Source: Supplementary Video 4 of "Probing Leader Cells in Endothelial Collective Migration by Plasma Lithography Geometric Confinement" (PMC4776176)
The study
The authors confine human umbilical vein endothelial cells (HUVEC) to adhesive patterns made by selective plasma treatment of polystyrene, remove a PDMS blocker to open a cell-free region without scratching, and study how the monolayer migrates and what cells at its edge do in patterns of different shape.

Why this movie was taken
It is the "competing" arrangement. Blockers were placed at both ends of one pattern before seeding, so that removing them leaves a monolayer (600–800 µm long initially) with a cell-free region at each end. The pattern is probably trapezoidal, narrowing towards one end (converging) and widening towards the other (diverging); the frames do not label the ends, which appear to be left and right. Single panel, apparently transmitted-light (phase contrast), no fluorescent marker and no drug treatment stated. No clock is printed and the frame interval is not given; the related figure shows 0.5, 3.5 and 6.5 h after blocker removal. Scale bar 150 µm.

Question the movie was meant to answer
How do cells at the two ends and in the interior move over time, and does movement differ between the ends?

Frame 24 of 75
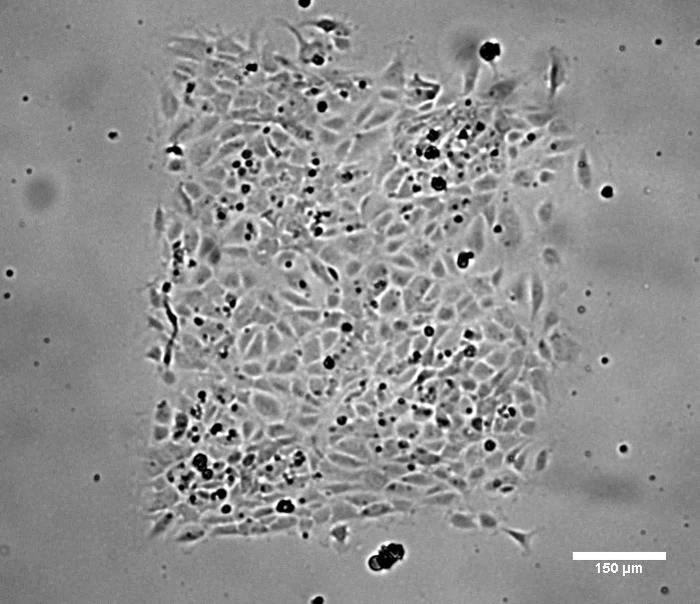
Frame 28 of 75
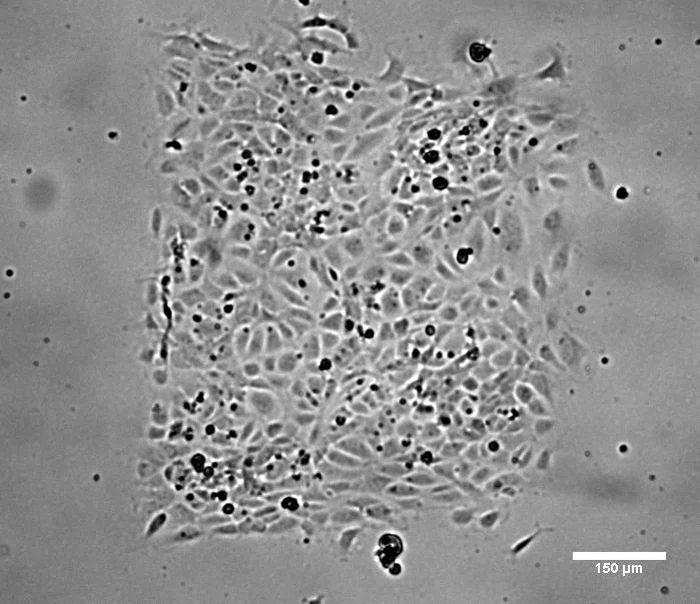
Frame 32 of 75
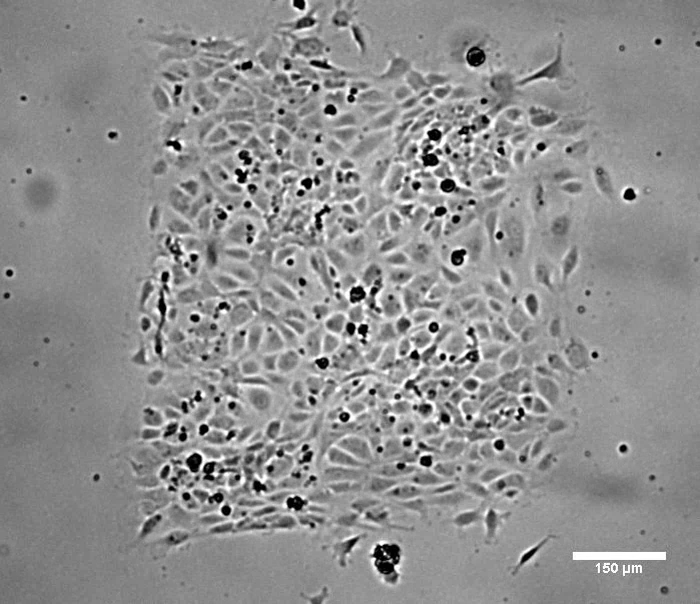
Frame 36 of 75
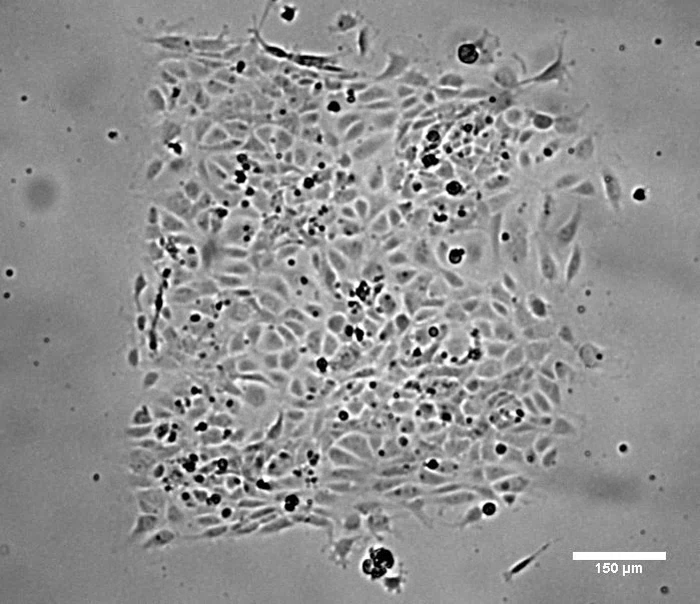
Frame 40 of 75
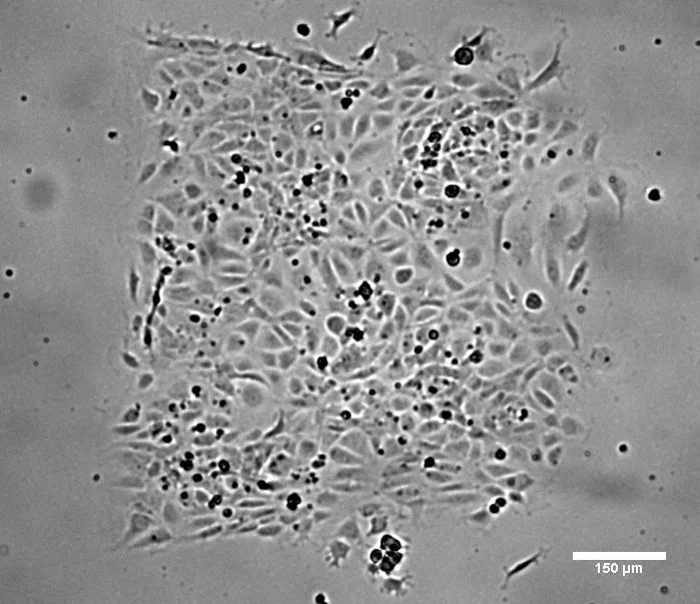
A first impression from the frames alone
Two dark clumps that look like debris attach and become groups of spread cells. Both clumps begin as dark, compact aggregates that shift position. The lower one moves tens of µm, partly toward the sheet. Both later sprout lamellae or spikes (about frames 30–55) and are replaced by spread, process-bearing cells. Seeing this twice suggests that these are viable aggregates and that part of the flank population landed there instead of leaking out of the sheet. It also suggests the flank becomes adhesive late, perhaps as cells deposit matrix or serum proteins adsorb, which is a guess. This changes how 'leaky confinement' should be read.

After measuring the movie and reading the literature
Two dark clumps beside the sheet hold living cells
In one movie, two of two dark clumps followed beside a patterned sheet of blood-vessel cells turned out to contain living cells that flattened out one by one, although other cells were already spread on the same flanks at the start.

What could not be tested comes first. There is no viability dye, lineage marker or matrix stain, and not every flank cell was traced back. In Video 3, neither of two clumps on the flank at frame 1 clearly dispersed. The claim is therefore limited to two of two clumps in one movie.

Those two look like debris but are not. The lower one is a cluster of rounded bodies that already carries fine processes at frames 1-20. It shifts by tens of micrometres, partly toward the sheet, becomes compact at frames 21-29, then slows. At frames 31-36 one cell flattens and leaves on the side away from the sheet; over frames 42-52 further bodies flatten, leaving a ring of spread cells and a few dark residues. Its dark area falls about tenfold. The upper clump drifts in from the top edge, settles near frame 20 beside a cell that was already spread, grows spikes from frames 28-33 and gives way to several process-bearing cells by frames 58-64; one of these may be the earlier cell. Stage drift is about 3 µm and the clumps' steps are uncorrelated.

So the observation is confirmed. Shape change is seen; viability follows from it, and origin as HUVEC left from seeding or shed later is inferred.

The wider reading holds in part. Clumps contribute flank cells, but border cells also move out and cells divide, and shares were not counted. That the flank turns adhesive late is untested. Spread cells stand on both flanks at frame 1 and the lower clump has early protrusions, which speaks against it; the compact phase at frames 21-29 and the growing number of flank cells in Video 2 would fit it.

One cluster in Video 2 and one in Video 3 also become spread cells, but ahead of the sheet, possibly on treated surface. They show that clumps can be alive, not that the flank behaviour repeats. Video 1 cannot test it.

Edge advance of 166 and 148 µm with published rates of about 29 and 24 µm/h suggests about 6 h in all, near 5 min per frame; this is inference.

The passages read do not discuss the clumps; Figs 4 and 6A show similar ones unremarked. The Supplementary Information was unavailable. No paper beyond the source was opened; abstracts indicate that aggregate spreading and reattachment are known. This is a useful caution for reading off-pattern cells, but ordinary biology.

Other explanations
1) Dead debris on top of cells that came from the sheet: about 4% for the clumps as a whole. Against: bodies flatten in place and one cell leaves opposite the sheet. For: 1-2 dark residues, and mixing with sheet-edge cells from frames 36-45.
2) Mitotic rounding mistaken for a clump: under 3%. Single dark spheres near the border do split in two and re-spread (frames 34-42 and 48-56), but the lower clump has many bodies and both last over 40 frames.
3) Leakage from the sheet and division on the flank: real and parallel. Lower-right border cells move off over frames 1-28 and dark upper-left border cells move off and spread by frames 20-30. Shares were not counted, so the clump contribution cannot be set against leakage.
4) Flank becoming adhesive with time: about 20% as main cause; possible contributor; untested.
5) Convection or drift giving the motion: stage drift about 3 µm, steps uncorrelated; local fluid motion of loosely held clumps may still explain single jumps such as frames 20-21.

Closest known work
Nearest paper OPENED: PMC4776176, the source; it shows such clumps without discussing them in the passages read. No other paper was opened; a read of PMC8124513 was refused because the call budget had ended. Leads from abstracts only:
PMC5691206 (not opened): cell aggregates on adhesive substrates spread as a monolayer around them. Same: aggregate becomes spread cells. Differs: deliberate aggregates on particle-coated ground.
PMC8124513 (not opened): floating cells of adherent cancer lines are viable and can reattach. Same: apparent debris is alive. Differs: cancer lines, no pattern.
PMC3895861 and PMC7049785 (not opened): endothelial cells migrate from spheroids on or in matrix. Same: endothelial cells leave an aggregate. Differs: made spheroids, matrix or hydrogel.
Left as new: only the setting, two stray HUVEC clumps dispersing beside a plasma-lithography pattern.

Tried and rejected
Static-speck noise control returned exact zeros, most likely no detection; discarded, phase correlation used instead. 'All flank cells come from clumps' rejected by border cells and divisions. 'Flank not adhesive at first' rejected as an absolute by frame-1 flank cells. My first version counted Videos 2 and 3 as repeats of the flank behaviour; narrowed, since those clusters may lie on treated surface and 0 of 2 Video 3 flank clumps clearly dispersed. Dark-area tracker after about frame 60 follows small residues. Searches on plasma-pattern leakage gave nothing relevant.

